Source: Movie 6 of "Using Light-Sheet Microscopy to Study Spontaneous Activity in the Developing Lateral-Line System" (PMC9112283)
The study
The authors use light-sheet microscopy and genetically encoded calcium indicators in living, immobilised zebrafish larvae to study calcium signals in neuromasts, the small clusters of sensory hair cells of the lateral line, while they develop.

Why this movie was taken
To record two regions of the same hair cells together, with no stimulus or drug treatment being tested. The larva is 2 days old, when hair cells in a neuromast are at different developmental stages. Hair cells express memGCaMP6s, a membrane-localised calcium sensor that brightens when calcium rises. Two partial maximum projections of one neuromast, seen from the top, are side by side: apical mechanosensory hair bundles (left) and the basal presynaptic area (right). Intensity is shown with a 16-colour lookup table; in the companion movies with this table, yellow, red and white mark increases. One volume every 3 s for 900 s; clock printed in the frames. Scale bar 5 µm.

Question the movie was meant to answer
Does the calcium signal in each region change over time without a stimulus, and how do the two regions of the same cell compare?

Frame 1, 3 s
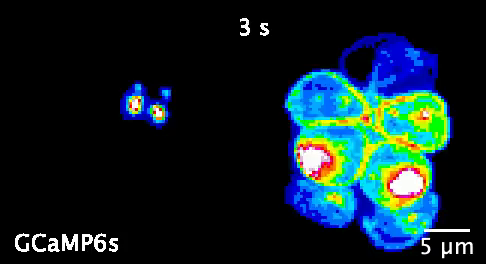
This neuromast is a small organ that detects water movement across the larva's skin, and its hair cells are still maturing. In functional hair cells, bending the apical bundle opens mechanotransduction channels, letting in cations including calcium. The resulting depolarisation opens CaV1.3 calcium channels at basal ribbon synapses, which release glutamate onto afferent neurons. Developing zebrafish neuromast hair cells are known to show spontaneous presynaptic calcium signals at 3 days, larger and more frequent than in mature cells (PMC6879205). This recording asks whether these cells do so a day earlier, and whether bundle and base change together.

At the start, the basal projection shows about seven closely packed cell bodies with very unequal memGCaMP6s signal. Two neighbouring cells hold large, saturated patches off-centre in their bodies, two others are marked mainly by their membranes, and those at the cluster's edges are dim. Apically, only two bundles are bright, each with a fainter spot nearby, so probably only some cells have well-developed, sensor-rich bundles at this level.

One frame cannot separate calcium from sensor abundance: stereocilia concentrate membrane, shared borders add two membranes together, and the saturated patches could be sensor held in internal membranes such as Golgi, or high calcium. Dim cells may be younger or simply express less. Changes over time within each cell will be the real evidence for activity.

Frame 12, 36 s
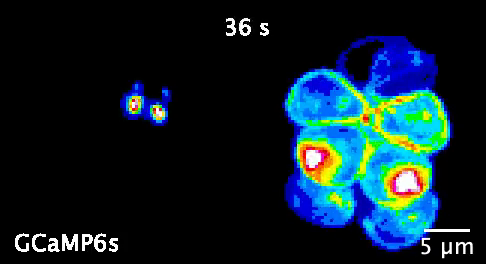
Basal calcium probably fluctuates in individual hair cells on its own schedule, without a stimulus. Of the two cells with saturated patches, the first loses much of its patch within 6 s, partly recovers by 15 s, then stays reduced. The second holds its signal, peaks around 21 to 24 s, and then shrinks. A neighbour marked mainly by its membrane loses a small internal hot spot by 15 s, regains part of it, and dims again by 36 s.

Sensor abundance should not rise and fall this quickly. Shared membranes stay nearly constant and the cells differ in timing, which argues against bleaching or whole-organ movement as the sole cause, though small focal shifts could contribute. Local calcium entry, perhaps through presynaptic CaV1.3 channels, and its clearance could explain the changes, but the channel is not identified here. Saturation hides their true size.

The apical signals are small but already hint at a match. The second bundle brightens briefly at 21 s, when the second cell's base peaks, and both then decline to 33 s. The faint spot beside it loses more than half its signal by 12 s, as the membrane-marked cell's hot spot fades. The larger bundle dims gradually. Each bundle may therefore belong to one of these cells, though one short interval is thin evidence.

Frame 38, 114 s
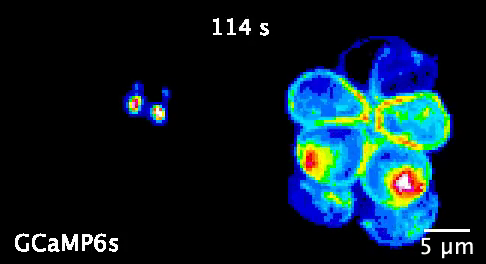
Two hair cells and two bundles fire together at 42 s, the strongest event so far. Both patches expand abruptly, from about 3 and 5 square micrometres of saturated area at 36 s to 17 and 18, and most of each cell body brightens. Both bundles brighten in the same volume, while the other cells, the shared membranes and the two faint apical spots hardly change, so a change in illumination or focus is unlikely. The bundles are back near their starting level by 45 s and the bases by about 51 s. A brief deflection opening transduction channels in both cells, perhaps from a twitch or water movement, would fit, although no movement is seen. Opposite bundle polarity in half the cells (PMC5388538) or immaturity might explain why neighbours stay silent.

Afterwards the two cells follow separate courses. The first weakens from about 63 s and has lost its saturated core by 102 s; its neighbour shrinks by 90 s, re-expands at 99 to 102 s and contracts sharply by 114 s. Bleaching cannot produce that rebound.

The larger bundle loses most of its saturated core between 63 and 87 s, as the first cell's base declines, while the other bundle holds. This selective match suggests that the larger bundle belongs to the first cell. The membrane-marked neighbour dims slowly.

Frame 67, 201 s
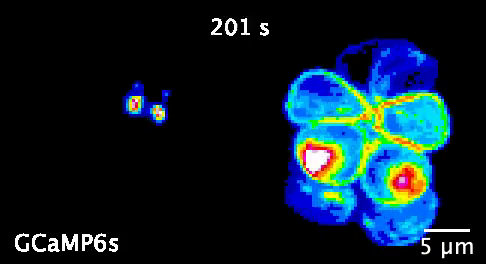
Basal calcium in the two cells with bright patches keeps rising and falling independently, and each patch returns to the same part of its cell body. The first cell regains a saturated core by 159 s, loses it by 186 s, then jumps within one 3 s sample, between 198 and 201 s, to its largest patch of this interval. This recovery means bleaching alone cannot explain its earlier slow decline. The other cell builds up from 120 s, stays mostly high through about 183 s, and collapses between 198 and 201 s.

The larger bundle brightens in the same 3 s step as the first cell's base at 201 s and regains part of its saturated core, while the other bundle dims slightly as the second cell collapses. The two cells therefore change in opposite directions at the same moment, each with its probable own bundle. Calcium entry at the bundle could depolarise the cell and recruit presynaptic entry, or both regions could follow one change in membrane potential; the sampling is too coarse to order them.

Steady membranes argue against a large focal shift. The membrane-marked neighbour's internal spots change little. The second bundle also dims slowly across this interval, which could include bleaching.

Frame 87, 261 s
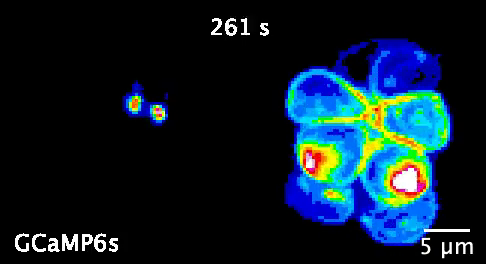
Basal signal in the two patch-bearing hair cells changes mostly in opposite directions over this minute. The first cell shrinks from its 201 to 204 s peak by 210 s, recovers to a second high at 246 s and is small again at 261 s. Its neighbour peaks abruptly at 219 s, loses its saturated core by 228 to 231 s, recovers only partly around 237 s, falls again by 246 s, and rebuilds to 261 s.

Separate bouts of calcium entry or store release could coincide this way, and nothing here shows that one cell inhibits the other. A slight tilt could move one patch into the partial projection and the other out. By 252 to 261 s a membrane-marked cell's interior looks rearranged and part of its outer border is weaker, so I would trust the earlier argument from steady membranes less.

The bundles favour calcium over tilt alone. The larger bundle's brightening at 201 s decays by 210 s with the first cell's patch. The other bundle is weakest from 225 to 234 s, around its cell's lowest point, and flashes brighter at 249 and 261 s, when that cell's base rises again. The faint spot beside it nearly vanishes by 261 s, as the membrane-marked cell also dims.

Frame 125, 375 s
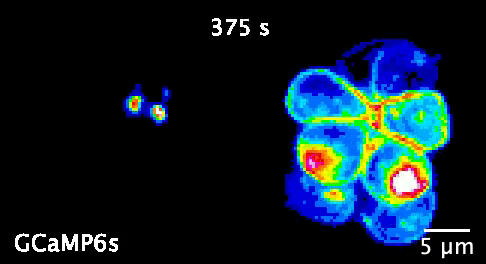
The two patch-bearing hair cells keep cycling without a stimulus, and the opposition I described up to 261 s does not hold as a rule. Both patches are larger at 300 s. They then diverge: the first shrinks by 309 s and reaches its largest saturated core around 336 to 339 s, while its neighbour, very large at 306 s, is lowest at 330 to 333 s. By 375 s the first has lost most of its core within 3 s, while its neighbour is large.

The second bundle follows the second cell: its core grows from 279 s to a peak near 306 s, fades by 330 s and recovers by 342 s. This slow up-and-down match at the two ends of what is probably one cell supports a whole-cell change, such as a shift in membrane potential. The larger bundle begins to dim at 372 to 375 s, as the first cell falls.

A dim cell beside the first is not silent: its small internal spot brightens from about 290 s, is strongest around 335 to 355 s and remains bright at 375 s. Local calcium or sensor-rich membrane moving into the projection could explain it.

Where several cells meet, the membrane signal strengthens to 357 s and eases slightly, which may be crowded membranes moving into better focus. The membrane-marked cell's internal spots also become sharper.

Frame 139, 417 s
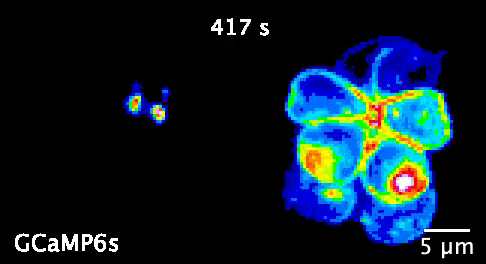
Basal calcium probably falls in both patch-bearing hair cells over this interval, with smaller, faster fluctuations on top. The first cell drops abruptly: most of its core goes between 372 and 375 s and it is already low by 378 to 384 s, after which it only flickers to 417 s. Its neighbour keeps a saturated core throughout, but the core shrinks to 402 s, re-expands by 411 s and contracts again by 417 s. Reduced calcium entry or store release, with continued extrusion, could explain the declines.

The apical signals fall with the bases. The larger bundle loses most of its bright core between about 372 and 390 s, alongside the first cell's drop, and stays dim. The other bundle dims to 399 s and partly recovers by 405 to 408 s, close to the course of the second cell's base. Bundle and base therefore probably share a change in entry or membrane potential in each cell. The first bundle's fall is lasting, so bleaching or a small change in bundle position may add to it.

The membranes where several cells meet stay strong and brighten slightly as both patches fall, which argues against uniform bleaching. Such persistence fits closely packed membranes better than a brief calcium event.

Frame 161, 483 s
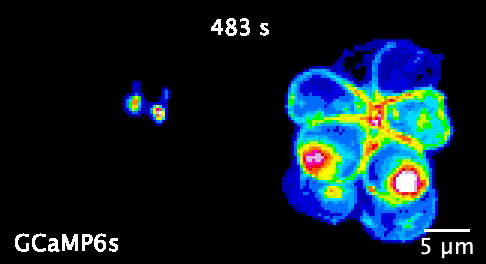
Basal calcium probably recovers in both patch-bearing hair cells, so their decline to 417 s was reversible rather than a lasting loss of sensor signal. The weaker, first cell rebuilds its patch quickly and regains a saturated core by 438 s; its neighbour enlarges by 429 to 432 s but contracts slightly by 438 s while the first is still rising. Both are high at 450 s, fall together at 462 s, and rise again by 471 s. Renewed calcium entry or store release could drive this, but the shared dip could also be a brief focal shift. Shared membranes barely change, which argues against a large one.

The membrane-marked neighbour's internal spot brightens from 459 s, stays bright from 465 to 474 s and has mostly subsided by 477 to 483 s. Over the same period the faint apical spot beside the second bundle lengthens and nearly doubles in signal, then falls back partly. Their shared timing makes a calcium rise in one cell more likely than two unrelated movements, and suggests that this faint spot is that cell's own small bundle.

The second bundle follows the second cell's base, brightening at 429 to 432 s and 444 to 450 s and dimming between and after. The first cell's larger bundle stays nearly steady and dim as its base recovers.

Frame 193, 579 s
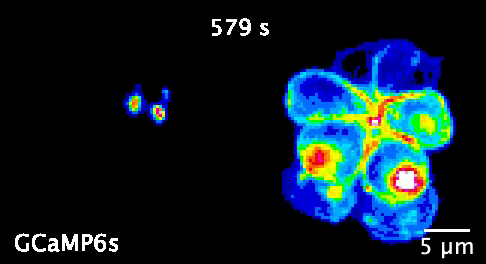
Basal calcium drops sharply in the first patch-bearing hair cell while the other slowly rises, so the two diverge again after their shared swings around 450 to 471 s. The first holds a broad saturated core, peaking at 519 s, loses almost all of it in one 3 s step between 522 and 525 s, stays at this floor to about 534 s and only partly recovers by 549 s. Its neighbour, reduced at 498 to 516 s, enlarges by 531 s, is largest around 546 s and contracts by 579 s. Entry or store release that stops abruptly, plus rapid extrusion, could explain so steep a fall. Shared membranes barely change across it, which makes a large tilt unlikely.

The first cell's bundle does not drop with its base. This collapse is therefore probably basal, for example closure of presynaptic channels or an end to local release, rather than a loss of apical entry. The second bundle, in contrast, rises from about 501 s to the mid 500s and eases again, broadly following the second cell.

The membrane-marked neighbour's scattered internal signal gathers into one rounder, brighter spot by 564 to 579 s, and its probable faint apical spot brightens to 573 s. That match favours calcium, although sensor-bearing membranes regrouping could contribute.

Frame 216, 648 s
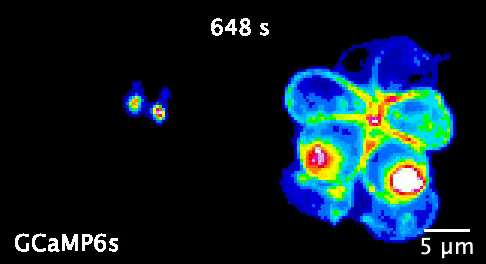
Basal calcium in the first patch-bearing cell collapses again and then recovers quickly. Its core brightens at 591 s, weakens from 600 s, and falls to a floor between 624 and 627 s, where it stays to 633 s with almost no strong signal. It rebuilds over the next 6 s to a saturated core at 639 s and holds to 648 s. The drop resembles the one at 525 s in speed and depth, which suggests a repeatable shut-off of local entry or release followed by its return. Its neighbour dips at 600 s, enlarges to 624 s and stays large, so it does not share the collapse.

The first cell's bundle does not dim during the collapse and is if anything slightly brighter, so the fall is again confined to the base. Steady cell outlines argue against a large focal shift.

The membrane-marked cell's rounded spot peaks near 591 s, fades at 603 s, partly returns around 621 s and has broken into scattered weak signal by 648 s. Its probable apical spot also brightens from 615 to 624 s, which supports calcium in that return. The cell's outer border becomes patchier by 636 to 648 s, so shifting membranes or focus may explain the later loss.

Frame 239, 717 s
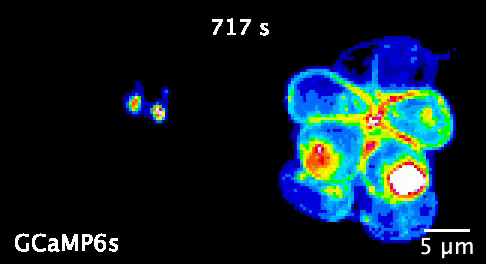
Basal calcium probably stays high in one patch-bearing hair cell while its neighbour keeps fluctuating at a lower level. The high, second cell dips at 654 s, then its saturated core broadens to 717 s with smaller dips, which fits entry or store release outpacing clearance for longer than in its earlier, shorter swings, though saturation hides any fluctuation inside the core. The first cell peaks at 669 to 672 s, loses most of its core by 681 s, is lowest near 699 s, partly recovers at 708 to 714 s and falls again by 717 s.

Both apical bundles make small changes that follow their own cells. The second bundle rises by about a tenth to 675 s, dips at 681 s and at 693 s, and rises again by 714 s, as the second cell's base does. The first cell's bundle reaches its lowest level at 699 s with its base and then recovers.

The membrane-marked cell rebuilds its rounded internal spot from 660 s. It is compact and bright around 705 s, then slightly smaller at 717 s. Its return near the earlier site suggests a recurring local calcium rise or a lasting membrane compartment, such as Golgi, moving in and out of the projection. The cell's patchy outer border also becomes smoother by 705 s, so shifting membranes or focus remain a serious alternative. Membranes where the cells meet brighten slightly.

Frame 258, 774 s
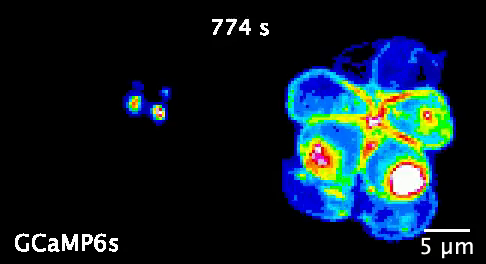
Basal calcium rises and collapses in the fluctuating, first patch-bearing hair cell while its neighbour stays high, again pointing to regulation cell by cell. The first cell's saturated core grows from 735 s to a high at 741 to 756 s, is gone one sample later at 759 s, stays at a floor to 768 s and is partly rebuilt at 774 s. This is its third abrupt collapse, after those at 525 and 627 s, and again fits entry or store release that stops suddenly while buffering and extrusion continue. The neighbour's core and the shared membranes barely change through the fall, so a large focal shift is unlikely, although saturation could mask a dip in the neighbour.

The first cell's bundle brightens slightly from 750 s and stays raised to 768 s while its base is down, so the collapse does not come from lost apical entry. Hyperpolarisation could close presynaptic channels while increasing the driving force for calcium at the bundle, but that is a guess from a small change.

The membrane-marked cell's internal spot is bright at 732 to 747 s, weaker by 756 s, and returns from 768 s as a small, intense point at 774 s. The faint apical spot beside the second bundle dims and returns with it, which favours a recurring calcium rise in one cell, though dim cells' outlines shift slightly at 774 s.

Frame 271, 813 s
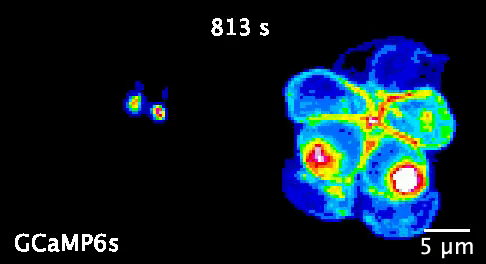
Basal calcium probably rises and then falls in the fluctuating, first patch-bearing hair cell, while its neighbour's long high phase eases. The first cell's saturated core is largest at 789 s and shrinks to about a quarter of that by 813 s. The neighbour's core is broadest at 783 s and about half that size by 813 s, so one cell is still rising as the other starts down. Calcium extrusion now probably exceeds entry or store release in both.

The bundles follow. The first cell's bundle brightens to 789 s and dims by 813 s, and the second bundle dims from 789 to 804 s as the second cell's base declines. With the base and bundle of each cell moving together, a shared change in membrane potential or apical entry is more likely here than during the abrupt basal collapses.

The membrane-marked cell's intense spot fades over about 20 to 30 s while the first cell is mostly rising. The faint apical spot that has followed this cell dims as well, falling most by 807 to 813 s. Its outline and the shared membranes change little, so falling calcium in that cell fits better than a large shift of the organ, though internal membranes could still have moved.

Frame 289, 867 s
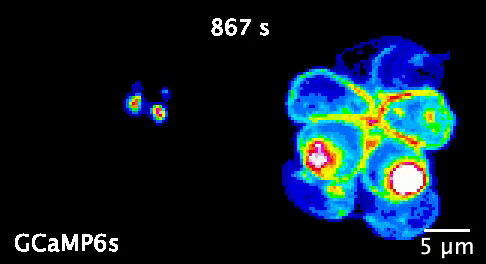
Basal calcium probably recovers in both patch-bearing hair cells, in different ways, so the easing I described at 813 s in the persistently high, second cell was only a brief dip. That cell's saturated core is broadest at 834 s, contracts around 849 s and is large again at 867 s, as if entry or store release repeatedly outpaces clearance. The fluctuating, first cell regains a saturated core at 828 to 831 s, loses most of it by 834 s, rebuilds it by 849 s, dips at 852 to 858 s and rises again by 864 to 867 s. Short bouts of entry or release with rapid extrusion could drive these swings. Cell outlines hold through them, so a large focal shift is unlikely.

The membrane-marked cell's internal spot only flickers, and the membranes where cells meet weaken slightly by 858 to 867 s.

Apically, the second bundle brightens at 834 s with its cell's peak, and the first cell's bundle is slightly brighter at 849 and 864 s, when its base is high. These matches are small, close to the noise. The faint spot that has followed the membrane-marked cell returns by 825 s without a clear rise in that cell, so its tie to the base is weaker here.

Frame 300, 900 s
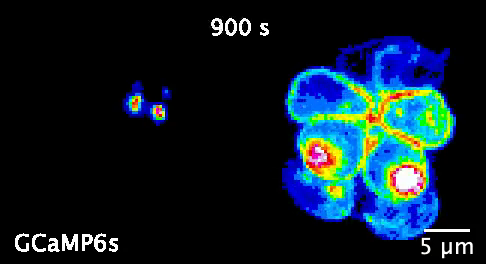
Basal calcium probably falls and partly recovers in the fluctuating, first patch-bearing hair cell, while its neighbour stays high and then eases. The first cell loses most of its saturated core between 873 and 876 s, stays low to 894 s, and regains part of the core by 900 s. The neighbour's core dips slightly at 876 s, is largest at 882 to 885 s, and contracts by 900 s, as the first cell recovers. Brief entry or store release in one cell and more sustained entry in the other still fits; steady outlines make a large focal shift unlikely.

The membrane-marked cell's compact spot spreads into scattered weak signal, from falling calcium or shifting internal membranes. Both bundle cores only flicker, and the faint apical spot dims by 888 to 894 s.

Across 900 s, basal signal varies repeatedly without a stimulus, and smaller apical changes often accompany it: both ends of two cells rise together at 42 s, the larger bundle brightens with the first cell at 201 s and fades with it after 372 s, and the second bundle follows the second cell's slower swings. The first cell's three abrupt basal collapses have no apical fall. Bundle and base are therefore linked but not locked. The calcium source remains unresolved.

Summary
Neuromast hair cells detect water movement: in functional cells, bundle deflection admits cations, and the depolarisation opens CaV1.3 channels at basal ribbon synapses. In this unstimulated 2-day-old organ, the basal memGCaMP6s signal varied mainly in two neighbouring cells, each with an off-centre bright patch. At 42 s both cells and both bright bundles flashed together for one volume, with no response in the other cells. Otherwise the two cells ran separate courses, sometimes opposed (201 to 261 s, 516 to 546 s), sometimes together (417 to 471 s). The first faded by 102 s, jumped back at 201 s, fell after 372 s, recovered by 450 s, and collapsed abruptly at 525, 627 and 759 s, recovering each time. The other rose and fell, then stayed mostly high from about 624 s. A membrane-marked third cell's internal spot came and went, and one dim cell's spot brightened around 335 to 355 s. Repeated calcium entry or store release, then extrusion, probably drives this. In 3-day-old zebrafish neuromasts, spontaneous presynaptic signals are a developmental feature, and the CaV1.3 blocker isradipine abolished them in a 6-day-old example (PMC6879205), so presynaptic entry is the leading candidate.

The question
Calcium signal changes without a stimulus in both regions, more strongly at the base. The two regions of a cell are linked but not locked. After removing slow trends and the 42 s event, the second bundle correlates with the second cell's base (about 0.6), the larger bundle with the first cell (about 0.3), and the faint spot beside the second bundle with the membrane-marked cell (about 0.6); mismatched pairs stay below 0.2. The bundles also lie in the same order as these cells, so ownership is probable, though no process is traced between the projections. Clear examples are 42 s, 201 s, the fall after 372 s, and the second cell's rise to 306 s and fall by 330 s. The exceptions are the first cell's three basal collapses, when its bundle did not dim. One-to-one pairing makes bleaching, focus or illumination unlikely as the main cause, though they may add to the slow dimming. Saturation and 3 s sampling hide true sizes and which end leads.

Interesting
Two cells and their bundles flash together at 42 s while neighbours stay silent. A brief deflection is my best guess, with moderate confidence; half the bundles in a neuromast face the opposite way (PMC5388538), which might explain the silent cells. Faster imaging of bundle position with calcium, with and without a transduction-channel blocker, would test it.

The first cell's base collapses within 3 s, three times, and stays low for about 10 s while its bundle holds or brightens slightly. Closure of CaV1.3 by hyperpolarisation, or an end to store release, could do this; I am confident of the collapse, not the cause. Voltage imaging with calcium, then isradipine or store depletion by thapsigargin, would separate these.

Each main patch stays within about 0.7 µm of its starting place in its cell. This could mark a presynaptic calcium site or sensor-rich Golgi. Co-imaging a ribbon marker, a Golgi marker and a calcium-insensitive membrane reporter would tell.

